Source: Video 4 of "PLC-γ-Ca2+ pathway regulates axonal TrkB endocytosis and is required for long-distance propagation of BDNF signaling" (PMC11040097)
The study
The authors grow embryonic rat cortical neurons in microfluidic chambers that separate axons from cell bodies, apply the neurotrophin BDNF to the axons, and test what PLC-γ and calcium signalling do in the response.

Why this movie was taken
It is one of a set of four (vehicle before and after BDNF; the PLC-γ inhibitor U73122 before and after BDNF). Here axons in the axonal compartment were pretreated with U73122 (5 µM) and then given BDNF (50 ng/ml). They are loaded with Fluo4-AM, a cytosolic calcium dye that brightens when calcium rises, shown in a blue-based colour scale (no key given). Single panel, confocal, live. The printed clock runs from 00:00:00 to 00:00:25, apparently seconds, over 52 frames. The scale bar is unlabelled (10 µm in the related figure). The direction of the cell bodies is not stated.

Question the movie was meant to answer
What does the axonal calcium signal do after BDNF is added in the presence of the inhibitor, if anything, and where?

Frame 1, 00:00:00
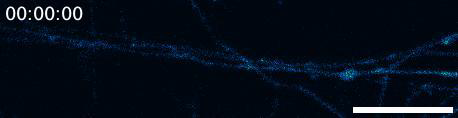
These are the axons of cortical neurons, lying in a different fluid compartment from their cell bodies, so BDNF reaches only the axons and any calcium response here has to begin in the axon itself or travel along it. An axon keeps cytosolic calcium at roughly 100 nM by pumping it out across the membrane and into the ER and mitochondria. From other work, BDNF makes TrkB phosphorylate itself, and docked PLC-γ then cleaves PIP2 into DAG and IP3; IP3 opens ER calcium channels, and TRPC channels add entry from outside. In hippocampal terminals a rapid BDNF effect on transmitter release needs both full stores and TRPC-type entry (PMC3397209). U73122 should block the PLC-γ step, though it is not perfectly selective, so any calcium rise that survives would point to another route or incomplete block.

At the start the axons appear to be at rest: Fluo4 is dim and grainy along the loose bundle and in the thinner axon crossing it, with no segment clearly flaring. One swelling, probably a varicosity, and a few stretches of neighbouring axon beyond it are brighter. Varicosities often hold mitochondria, ER and vesicles, so calcium may be higher there, but a thicker swelling also simply contains more dye, and Fluo4 is not ratiometric. The same swelling was already about as bright in the recording of these axons with U73122 before BDNF, so BDNF did not create it. BDNF should now be present, although how long before this frame is not stated, so this is not a pre-stimulus baseline.

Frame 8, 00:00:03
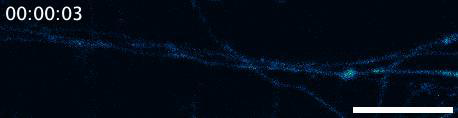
The axons hold their resting calcium over these three seconds: no segment rises and stays up, and no wave travels along the bundle or the thinner crossing axon. The varicosity remains the brightest site but only flickers, brightening for about a second and falling back. The short stretch of axon just beyond it looks a little brighter now, but no more than this dim Fluo4 signal varies from one frame to the next, so I would not call it a release event yet.

The varicosity's steady excess fits a thicker, dye-rich swelling or a stable, slightly higher local calcium level better than an ongoing transient. In HEK cells, IP3-driven puffs last only some tens of milliseconds at half their height (PMC6127726), whereas waves last seconds. At about two frames per second, a sustained wave should show, while most small puffs would be missed. The quiet is compatible with PLC-γ block, but it cannot yet count in favour of it, because the vehicle-treated axons in the paired BDNF recording are also still quiet at 3 s.

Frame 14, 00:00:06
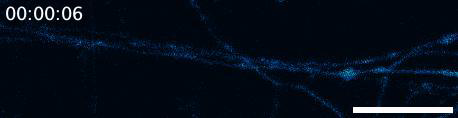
The axons are still holding calcium near rest: along the bundle, the crossing axon and the branches beyond the varicosity, Fluo4 stays dim and no rise persists or spreads. The short stretch just past the varicosity that looked brighter at 3 s had faded by the next frame or two and did not recruit its neighbours. That argues against the start of a wave. A single small puff would also vanish that fast, so one brief local release cannot be ruled out, but noise is the simpler reading.

The varicosity stays brightest and ends slightly dimmer than at 3 s, within its own flicker. Calcium entry and release are therefore probably still balanced by pumping and ER and mitochondrial uptake. With BDNF on the axons, no regenerative IP3-driven release has followed in these six seconds. Block by U73122 would explain that, but so would a response that is simply slow to start: receptor activation and IP3 build-up take time, and in the paired vehicle recording with BDNF the axons are still almost as dim at this point on its clock.

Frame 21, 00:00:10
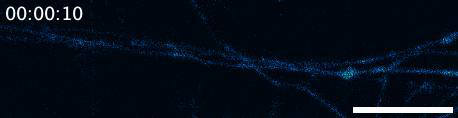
The axons still hold calcium near rest at 10 s, with no sustained or spreading rise in the bundle, the crossing axon or the branches. The varicosity was briefly brighter at about 9 s, but had dimmed by the next frame, and the axon on either side did not follow. That is close to its earlier flicker, so I would not count it as a release event, though a small, short puff confined to the swelling would look much the same.

The quiet now begins to mean something. In the paired recording of vehicle-treated axons with BDNF, one axon has by this time on its clock brightened several-fold along its whole visible length, as a wave that crossed it in about two seconds at roughly 17 µm/s if the bar is 10 µm. Such a wave would be obvious here, and none appears, which favours U73122 stopping IP3-driven release. Most axons in that vehicle field stayed dim too, however, and the moment of BDNF addition is not marked in either recording, so these axons could simply be non-responders.

A burst of action potentials should brighten a long stretch of axon almost at once, and none does, although a single spike could be too small to see. In other cells U73122 can itself make the ER leak calcium, but no progressive rise suggests that here.

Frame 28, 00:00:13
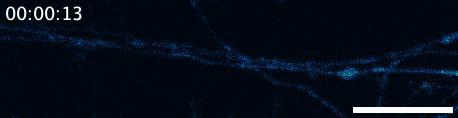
The axons still hold calcium near rest at 13 s, and no segment of the bundle, the crossing axon or the branches shows a rise that persists or spreads. The varicosity is the one candidate: brighter around 10 to 11 s, down for a frame or two, then at about 12 s the brightest it has been so far, roughly 10% above its average, before easing back over the next second. A small release or entry confined to the swelling, cleared by pumps and stores, could look like that. But the axon on either side did not follow, and the excess is hardly larger than the site's frame-to-frame swings, so noise around a stable mean is the simpler reading.

The varicosity has also kept its place relative to its neighbours. Cargo in fast axonal transport, at roughly 1 µm/s in other neurons, would have moved visibly by now if the bar is 10 µm, so this is probably a fixed swelling of the axon. Store-operated or TRPC entry would be expected to lift the baseline gradually, and no such climb is evident. Nor has any axon carried the wave seen by now in one vehicle-treated axon given BDNF. That remains compatible with PLC-γ block, but also with non-responding axons or a response too small to detect.

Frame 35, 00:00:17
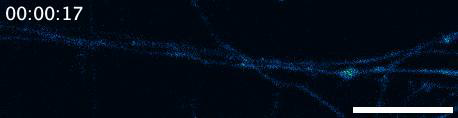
The axons stay close to resting calcium through 17 s: the bundle, the crossing axon and the branches stay dim and grainy, with no rise that lasts or travels. Two sites flicker. The far stretch of the axon running on from the varicosity brightens for a single frame at about 16 s, while the varicosity itself is slightly dim; in the current frame the far stretch is back to its usual level and the varicosity is brighter, though no more than it was at 14 s. The axon between them does not follow either one.

A real rise confined to one site is plausible, because calcium buffers, ER and mitochondria can keep a small release or entry local. But each rests on a single frame, and the lack of any signal in between argues against one event passing from the far stretch to the swelling. Even if real, neither would show that BDNF caused it: spontaneous release or entry, or incomplete block by U73122, could look the same. Along the rest of the axons, nothing suggests widespread IP3-driven release.

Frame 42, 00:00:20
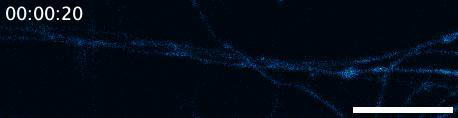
The axons again stay near resting calcium, and the brightening of the varicosity at 17 s does not hold up: Fluo4 there drops in the very next frame, about half a second later. It brightens modestly again around 19 s and is dimmer by 20 s, where it reaches its lowest level so far, so the swelling is fluctuating around its usual level rather than decaying from a rise. A sizeable release would probably have left a tail, because pumps and stores need time to clear calcium and the dye itself slows this by buffering; the responding axon in the vehicle recording with BDNF stays bright for many seconds. A very small puff could still be hidden.

The axon just beyond the swelling has a faint bright point at 18 s and again at 20 s, but it neither builds nor spreads. If IP3 is being made here, it is probably too little, or the stores too unresponsive, for release at one site to recruit the next. PLC-γ block would fit, but so would axons that simply do not respond in this short window.

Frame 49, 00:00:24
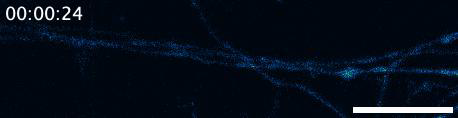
The axons end this interval close to the resting calcium they began with. The only candidate is the axon running straight on from the varicosity. Its far stretch shows a few bright points at 21 s, dims for a frame, is brighter for about two frames between 22 and 23 s, and is back at its usual level, still above its neighbours, by 24 s. The length between it and the varicosity is then brighter by about a quarter for one frame at 23 s. The varicosity is dim at that moment and flickers as before, and neighbouring axons do not follow, so nothing is recruited along the bundle.

A small local release or entry that began toward the far end is possible, but each step lasts only a frame or two, and coarse video compression exaggerates small intensity steps there, so I would not count it as an event. Extrusion and store uptake are probably still matching calcium influx and leak, though dye bleaching could hide a slow, small rise.

Over 24 s, then, no sustained or propagating response is evident, whereas one vehicle-treated axon given BDNF carried an unmistakable calcium wave within about 9 s of its clock and is still bright. That contrast fits U73122 blocking PLC-γ, but one responding axon in a single control field cannot exclude that these axons would have stayed quiet anyway.

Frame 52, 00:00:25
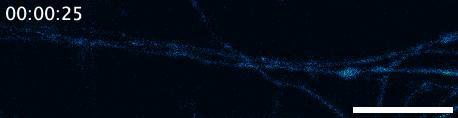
The axons finish the recording much as they started, close to resting calcium, with no rise that lasts or spreads along the bundle, the crossing axon or the branches. The varicosity is still the brightest fixed site and only flickers. The far stretch of the axon running on from it stays brighter than its neighbours through this last second, at its usual level, with a small bright patch at the end. That patch does not advance back toward the varicosity, which argues against a travelling wave. A thicker, dye-rich stretch or slightly higher local calcium could explain it, and the axon leaves the view there, so activity beyond cannot be judged.

Overall, pumping and store uptake probably kept pace with calcium entry and leak. This is what PLC-γ block would predict, and it contrasts with the wave in one vehicle-treated axon after BDNF. But 25 s of quiet in one field, set against one responding axon in another and without a marked time of BDNF addition, cannot establish that U73122 is the reason.

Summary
These axons, kept in a separate fluid compartment from their cell bodies, hold cytosolic calcium low by extruding it and taking it into the ER and mitochondria. BDNF can disturb that balance: from other work, TrkB recruits PLC-γ, which makes IP3, and IP3 opens ER channels; TRPC channels can then add entry from outside. U73122 should interrupt this at PLC-γ.

From 0 to 25 s the axons showed no sustained or spreading Fluo4 rise. The bundle and crossing axon stayed dim, their averages moving by no more than about 6%. One fixed varicosity remained brightest, with brief fluctuations of up to about 10%, the largest at 12 s. The axon running on from it was already bright at its far end at 0 s, flickered at 16 s and 21–23 s, and was still brighter than its neighbours at 25 s. Neither site recruited the adjoining axon, so calcium influx, leak and removal probably stayed nearly balanced, although bleaching could hide a slow, small rise.

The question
The axons show no clear calcium response to BDNF while PLC-γ is inhibited. These are the same axons as in the recording with U73122 before BDNF, where the varicosity was already about as bright and the bundle no dimmer. In the vehicle-treated field, by contrast, BDNF is followed by a wave in one axon from about 6.5 to 8.5 s on its clock, which raises Fluo4 several-fold on the display and is still largely present at 25 s. Nothing like it appears here.

The contrast fits U73122 blocking the response, but the answer is partial. Only one axon of several responded in the vehicle field, so silent axons are common even without the drug. Each condition is one short field, and the time of BDNF addition is not marked. Repeated fields, and an inactive analogue of the drug, would be needed to assign the quiet to PLC-γ.

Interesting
First, the varicosity stays bright and in place throughout. It could be a stable site with higher calcium, perhaps a presynaptic bouton, or simply hold more dye. I am confident it persists, but not why. A ratiometric indicator or volume dye, with synaptic and mitochondrial markers, would separate these.

Second, the wave missing here travels at roughly 17 µm/s in the vehicle-treated axon, if the bar is 10 µm, and is strongest at its swellings. That is far too slow for an action potential and suits release passed from one store site to the next, probably with entry. I am confident of the wave, less so of its source, since it is one axon. Emptying the ER stores or removing external calcium would test it.

Third, no long stretch of axon flashes together here, so strong spike bursts were probably absent. I am moderately sure, since single spikes could be missed. Axonal stimulation would show whether the dye can detect spikes, and ionomycin at the end whether it still reports calcium in these drug-treated axons.

